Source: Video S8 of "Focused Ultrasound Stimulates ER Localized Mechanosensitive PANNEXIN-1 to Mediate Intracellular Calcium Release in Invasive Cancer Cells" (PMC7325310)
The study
The authors apply focused ultrasound to cultured human cells, image intracellular calcium at the same time, and test what the membrane channel PANNEXIN1 (PANX1) does in any calcium signalling.

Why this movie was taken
It is one of three movies of HEK 293T cells, used as a non-invasive line, transfected with different constructs: dsRED (this movie, the control), a truncated PANX1 fused to mRFP, or full-length PANX1. Cells are loaded with Fluo-4 AM, a calcium dye (shown in grey, brighter when calcium rises). Single panel, wide-field epifluorescence at 4×, recorded at 1 frame per s; 241 frames, so about 240 s. The 46-MHz ultrasound is on from 50 to 200 s. The beam is about 70 µm wide at its focus; the focus position is not marked in the frames checked. No scale bar or printed clock is visible in them.

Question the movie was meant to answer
Does calcium change in dsRED-transfected control HEK cells before, during or after ultrasound, and if so, when and where?

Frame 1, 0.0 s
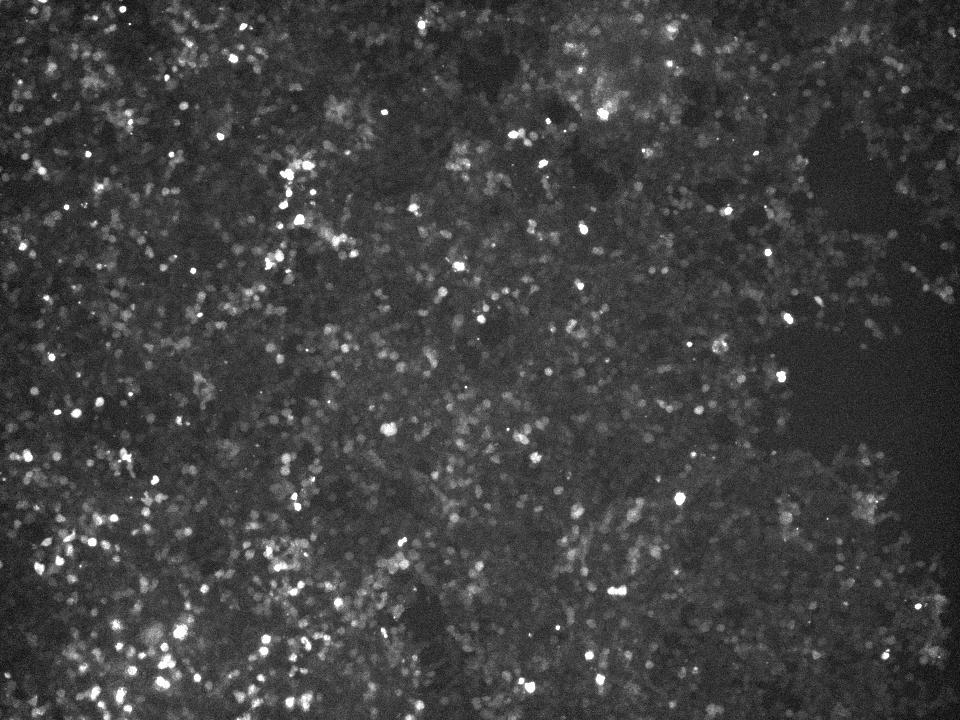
These HEK 293T cells form a near-continuous sheet, broken by a large cell-free gap on one side, and each cell's Fluo-4 reports free cytosolic calcium. In resting mammalian cells, pumps in the plasma membrane and endoplasmic reticulum hold that calcium near 100 nM, against millimolar levels outside and a large store in the reticulum. Calcium can rise quickly if membrane channels open or if IP3 receptors release the store. From other work, PANX1 can pass ATP out of the cell, and HEK cells carry P2Y receptors that turn extracellular ATP into IP3 and store release, so one stimulated cell could recruit its neighbours. The dsRED control adds no PANX1, so the experiment asks whether the cells' own machinery is enough to answer focused ultrasound.

The ultrasound is still 50 s away, so this is the unstimulated baseline. Most cells are dim, as expected for low resting calcium, while scattered rounded cells and clusters are much brighter. Those may have raised calcium, but Fluo-4 is not ratiometric, so heavier dye loading, cell thickness or piled-up, rounded or dying cells would look the same. One frame cannot separate these; only brightening over time will reveal calcium signalling.

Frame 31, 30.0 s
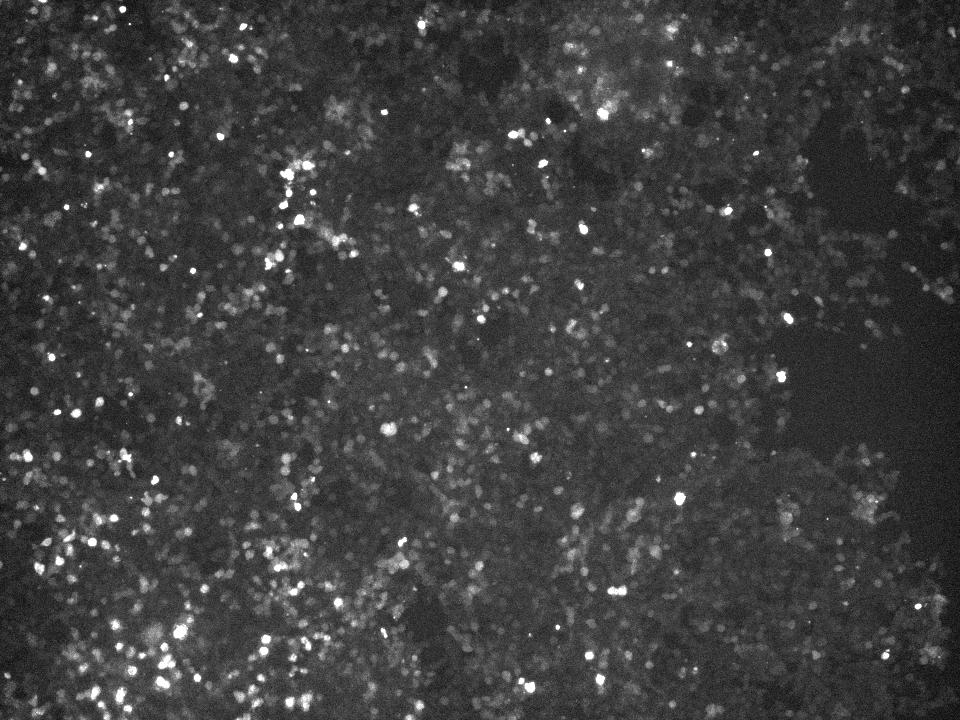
The HEK 293T sheet is mostly at rest through these 30 s, but a few single cells change their calcium signal with no ultrasound present. One elongated cell beside the cell-free gap starts bright, peaks at about 12 s and has lost roughly 40% of its Fluo-4 signal by 30 s, while it keeps its place and its neighbours hold steady. One dim cell in the sheet brightens at about 5 s, peaks at 9 s and is half gone by 17 s. A rise within seconds and a decay over 10 s or so is the pace of a store-release transient being cleared by the calcium pumps, so that cell probably fired spontaneously; the slower fade of the first could also be dye leaving a damaged cell.

Neither change passes to neighbours, so a single active cell does not recruit this sheet. The baseline is therefore quiet but not silent, and a response to ultrasound must stand out from such isolated events. Most bright, rounded cells keep their brightness, which fits heavy dye loading, thickness or lasting calcium overload, still not told apart. Several are at the top of the recording range, where a further rise could not show.

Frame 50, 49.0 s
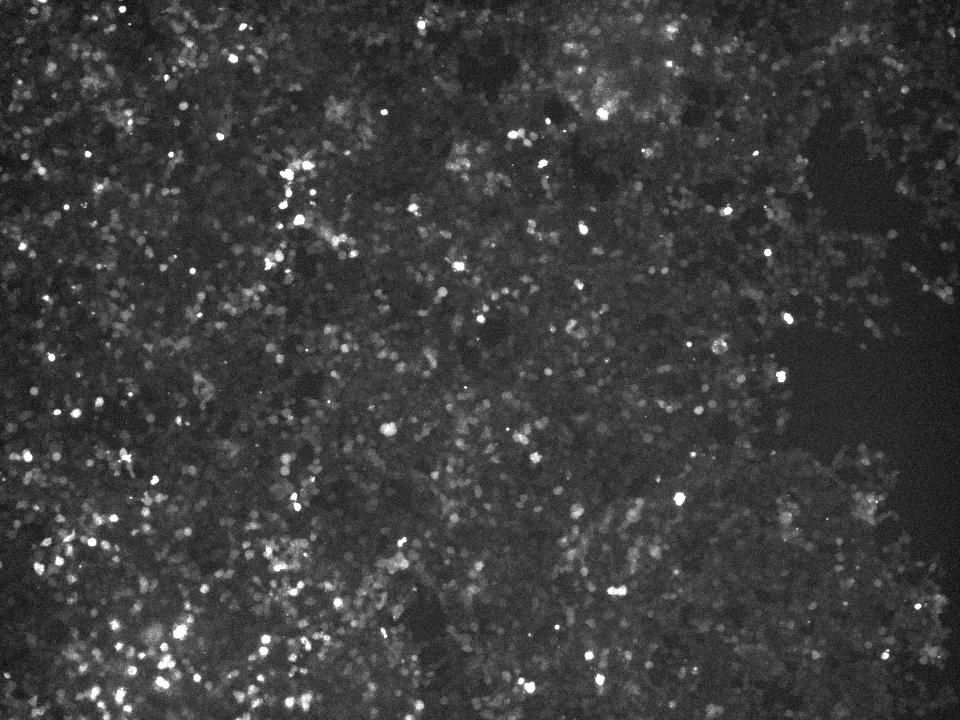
The HEK 293T sheet stays without any spreading calcium signal up to one second before ultrasound, while single cells go on changing on their own. The elongated cell beside the gap continues to fade, to roughly a fifth of its early signal, as expected if pumps are clearing calcium or dye is leaving it. One cell in the crowded region gains about a third by 39 s and holds most of the gain. Their neighbours do not follow, so any ATP these cells release is not enough to start a relay.

From about 46 s the middle of the sheet dims smoothly by about 7%, in a broad round area spanning many cells. Its late start and smooth shape do not fit steady dye bleaching, and no individual cell stands out, so a change in light path or in the dye-containing medium is more likely than a coordinated fall in calcium. Its cause is not shown. The baseline still argues against widespread spontaneous store release or lasting activation from handling the dish.

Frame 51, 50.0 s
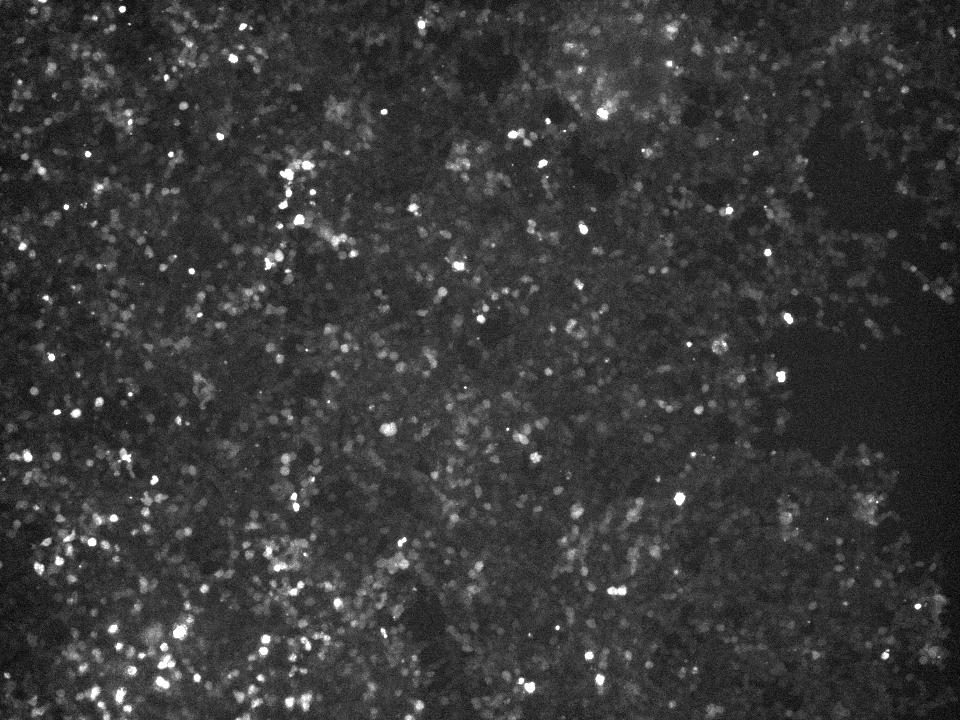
Ultrasound now pushes on the HEK 293T culture mechanically, before any cell shows a calcium rise. Several loosely attached, rounded cells in different parts of the sheet begin to shift within this one second, each outward from a common point near the middle of the sheet. That pattern is what fluid driven down the beam would do as it meets the dish and spreads sideways (acoustic streaming), so the point probably marks the focus. In other work, 33-MHz ultrasound moves and strains HEK 293T cells mainly through the shear of such streaming (PMC7804118). Most cells in the sheet do not move measurably, being held by their adhesions.

The loosest visible cell, a bright rounded one in the crowded region, moves by about 0.4 of its diameter. It is already at the top of the recording range, so its calcium cannot be judged. The whole field also dims by about 6%, including the cell-free gap, so this step is not a fall in cell calcium. Channel-mediated entry could show within a second, but ATP release and IP3-driven store release commonly need longer.

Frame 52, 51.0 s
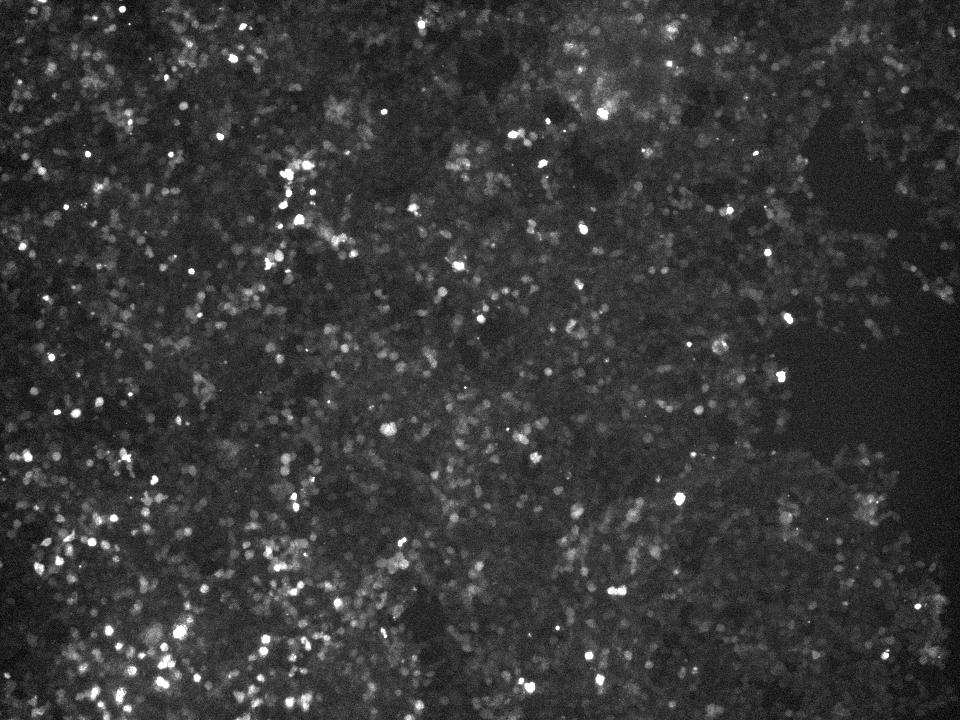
The streaming push continues about one second into the ultrasound, and the HEK 293T sheet still shows no calcium response. The bright, rounded cell in the crowded region moves about another half diameter outward from the middle of the sheet. HEK cells are typically about 15 µm wide, so this is several micrometres in a second, far faster than crawling; the cell is carried passively on weak attachments. The other loose cells hold or extend their smaller outward shifts, which makes a shared flow more likely than drift of a single cell.

No dim cell gains Fluo-4 signal beyond flicker, either near the middle of the sheet, where the flow seems to originate, or along the gap. A large, immediate influx through mechanically opened channels is therefore not visible, although a weak rise in the few cells under a 70-µm beam could be missed. Slower ATP release and IP3-driven store release remain possible.

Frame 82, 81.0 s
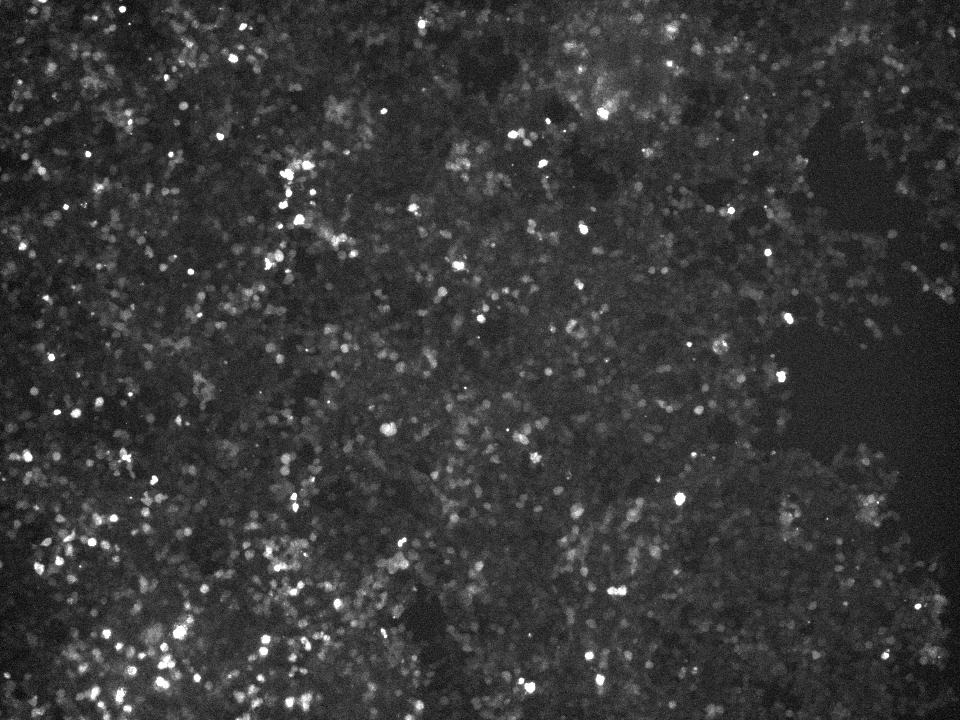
The HEK 293T cells show no spreading calcium response after about 31 s of ultrasound, but the flow keeps working on them and one distant cell brightens. At about 54 s a small, bright rounded body is swept from its place, blurred along its path, and is gone in the next second; streaming probably broke its last attachments. Other loose cells keep creeping outward, so that by 81 s their typical shift is roughly double that at 51 s, and the loose cell in the crowded region moves by less than half a diameter more. This sustained, shared drift supports continuing flow. The anchored sheet resists it.

One dim cell far from the middle brightens from about 72 s and is near its peak by 79 to 81 s, while its neighbours stay dim. The speed fits calcium entering or leaving stores in that cell alone. Isolated changes also occurred before ultrasound, so this one cannot be assigned to the beam. No cell near the apparent focus answers clearly, so the control cells probably open too few channels there to reach the store-release threshold. The movie cannot show which step is missing.

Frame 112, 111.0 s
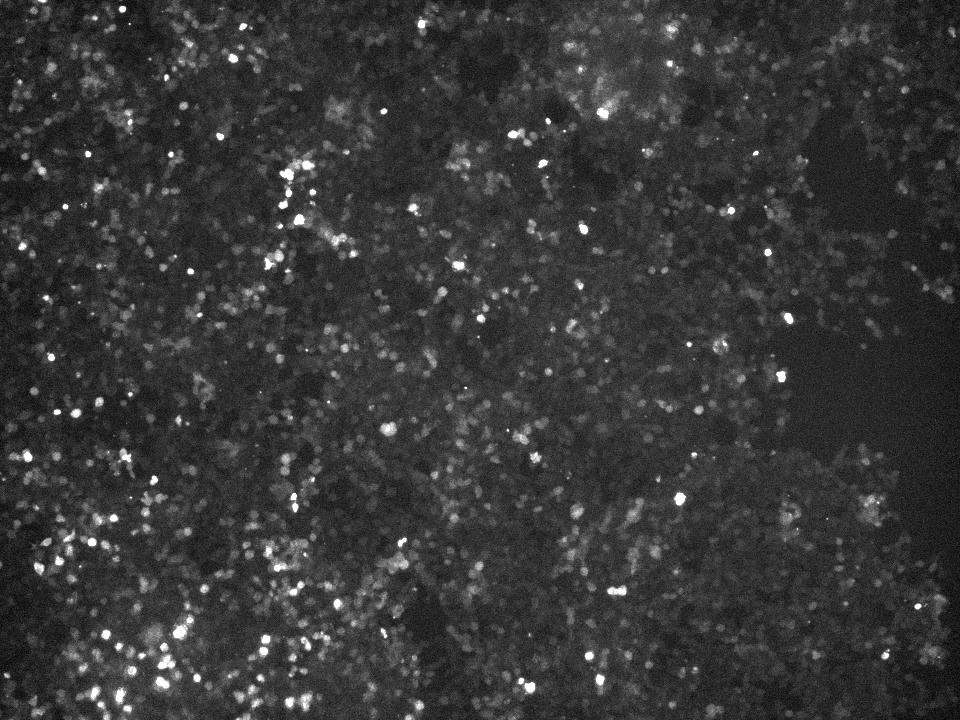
Several HEK 293T cells, scattered far apart, now fire single calcium transients about 30 to 60 s into the ultrasound. One that was bright at 81 s is half recovered by 88 s. A dim cell brightens at 94 s, peaks at 98 s and is half recovered by 103 s; another peaks at about 104 s and is half recovered by 113 s; a third, nearer the middle, rises at 94 s and decays more slowly. One more is near its peak at 110 s. A rise in a few seconds and a half-width of about 8 to 20 s fit store release or a brief influx, then clearance by pumps.

These cells do not light in order outward from the middle, and the cells between them stay dim, so this is independent firing rather than a relayed wave. It is denser than in the 50 s before ultrasound. Streaming shear acting on a sensitive few is possible: in other work, small responses to shear persist in about 5% of HEK 293T cells lacking Piezo1 (PMC7804118). Spontaneous clustering is the alternative.

The cells that recover return to their earlier brightness rather than going dark, which argues against membrane tearing with dye loss. The loose cell in the crowded region hardly moves.

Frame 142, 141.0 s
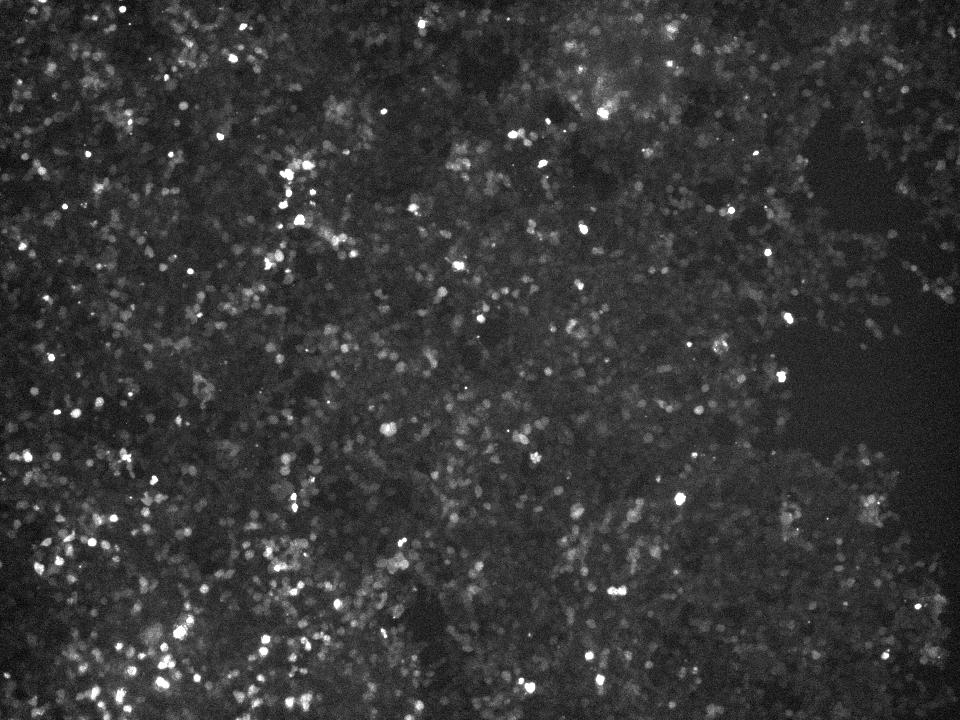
HEK 293T cells keep firing isolated calcium transients about 60 to 90 s into the ultrasound, still without recruiting neighbours. A dim cell peaks at 117 s and is half recovered by 125 s; an already bright elongated cell near the middle roughly doubles its signal by about 122 s and then recedes; two more, far from the middle, peak at about 135 s. Each stays in place while nearby cells hold steady, so calcium rises cell by cell. If ATP is released, it does not build up to a level that recruits a patch.

The loose cell in the crowded region is swept away. Between 121 and 122 s it jumps outward by more than half a diameter, in the direction it had been creeping since ultrasound began, and by 123 s it is gone, leaving dim sheet. A jump before loss fits detachment in the flow better than rupture in place, though I cannot follow where it goes. Cell detachment under ultrasound-driven shear is reported for HEK 293T cells (PMC7804118). Its neighbours do not respond to the loss.

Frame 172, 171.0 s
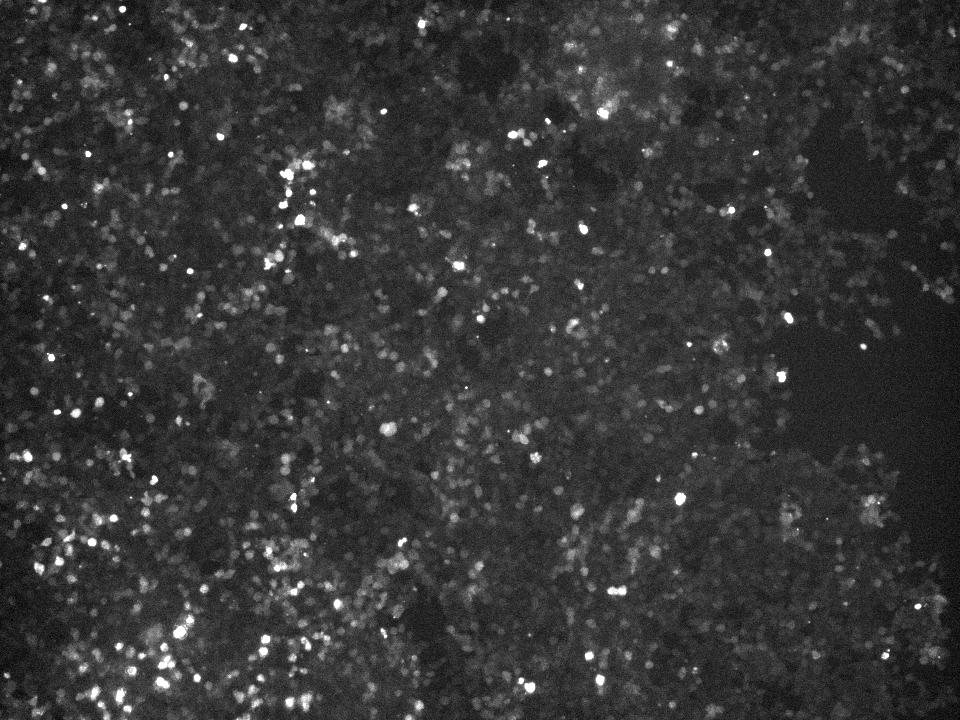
A resident rounded cell in the cell-free gap raises its calcium about 100 s into the ultrasound. A dim body has held this exact place since the start, so nothing has settled here. Its Fluo-4 signal starts to climb at about 148 to 150 s, is half up by 155 s and is close to a plateau by 171 s, some six-fold above its resting level. A rise taking some 20 s and then holding is slower than the brief transients in the sheet; sustained entry, or a damaged membrane letting calcium in, would fit. It lies far from the middle of the sheet, and cells along the gap do not follow it.

The elongated bright cell near the middle fires a second time: its first transient has ended by about 145 s, and its signal climbs again from 156 s, reaches a peak at about 163 s and is still raised at 171 s. Repeated firing means that its calcium stores and pumps recover within tens of seconds. Its neighbours stay steady. The control cells thus have working calcium signals and dye, yet nothing relays between them.

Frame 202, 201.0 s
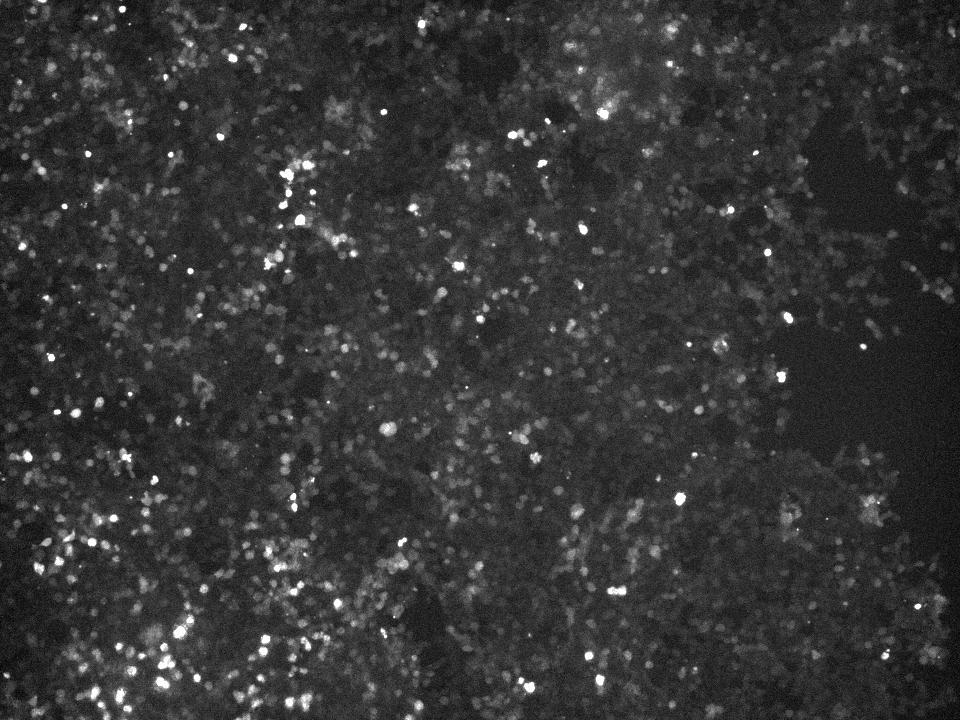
The elongated HEK 293T cell near the middle of the sheet ends its second calcium transient. Still raised at 171 s, its Fluo-4 signal is half down by 179 s and near rest by about 186 s, while it keeps its place and its neighbours hold steady. That pace, and the repeat of an earlier rise, fit pumps clearing calcium after store release rather than dye leakage. It does not recruit the cells around it, so any ATP it releases stays below the relay threshold. The rounded cell in the gap keeps its calcium signal high throughout.

When ultrasound stops at 200 s, the loosely attached cells spring back toward the middle of the sheet, recovering about a third of their outward shift within a second or so. This elastic recoil, the reverse of what happened at onset, shows that steady streaming had been leaning on them throughout. Two dim cells nearer the middle begin to brighten at about 200 s; one frame after switch-off it is too early to say whether they are firing.

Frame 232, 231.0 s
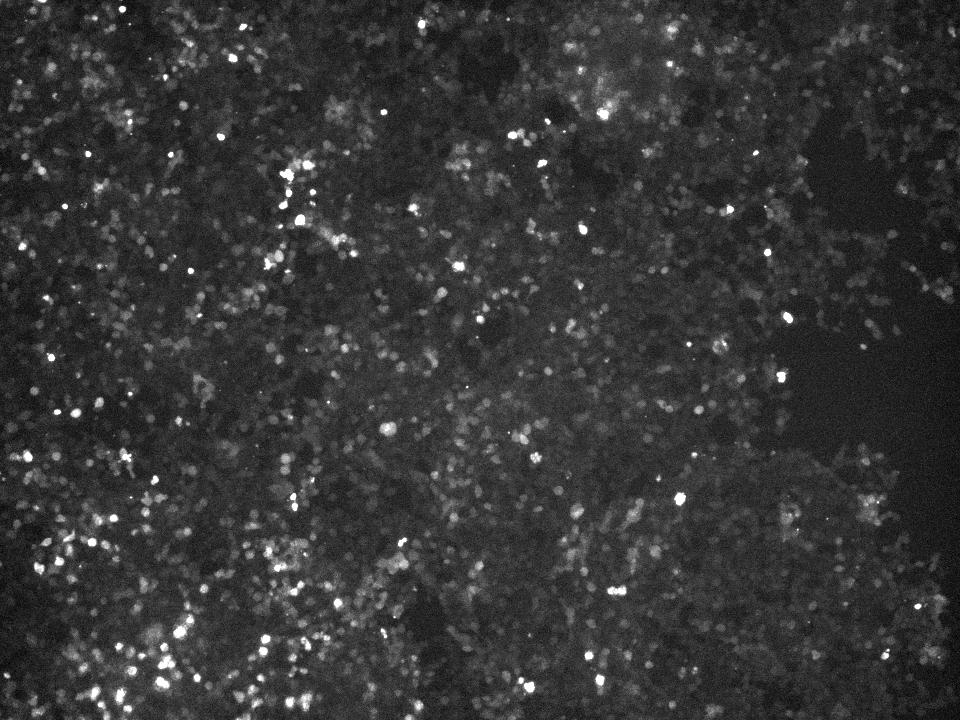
Two separate HEK 293T cells fire short calcium transients just after the ultrasound ends. Dim until about 200 s, both peak at 204 s and are half recovered by 209 to 210 s, without moving. One lies only about four cell diameters from the point the loose cells were pushed away from, the other about fourteen. Their shared timing makes a response to release from the beam possible, as membranes and adhesions relax when flow stops, but two cells could also coincide by chance. Cells between and around them stay dim, so nothing is relayed.

The rounded cell in the cell-free gap loses about half of its raised signal by 224 s and is still falling at 231 s, without moving. Its resting signal was visible before it rose, so slow calcium clearance is a good reading; dye loss remains possible. The elongated cell near the middle does not fire again. Loose cells keep part of their outward shift, so some attachments have slipped rather than stretched.

A large blurred body drifts across the sheet toward the middle, floating above the cells; its haze is not a calcium rise.

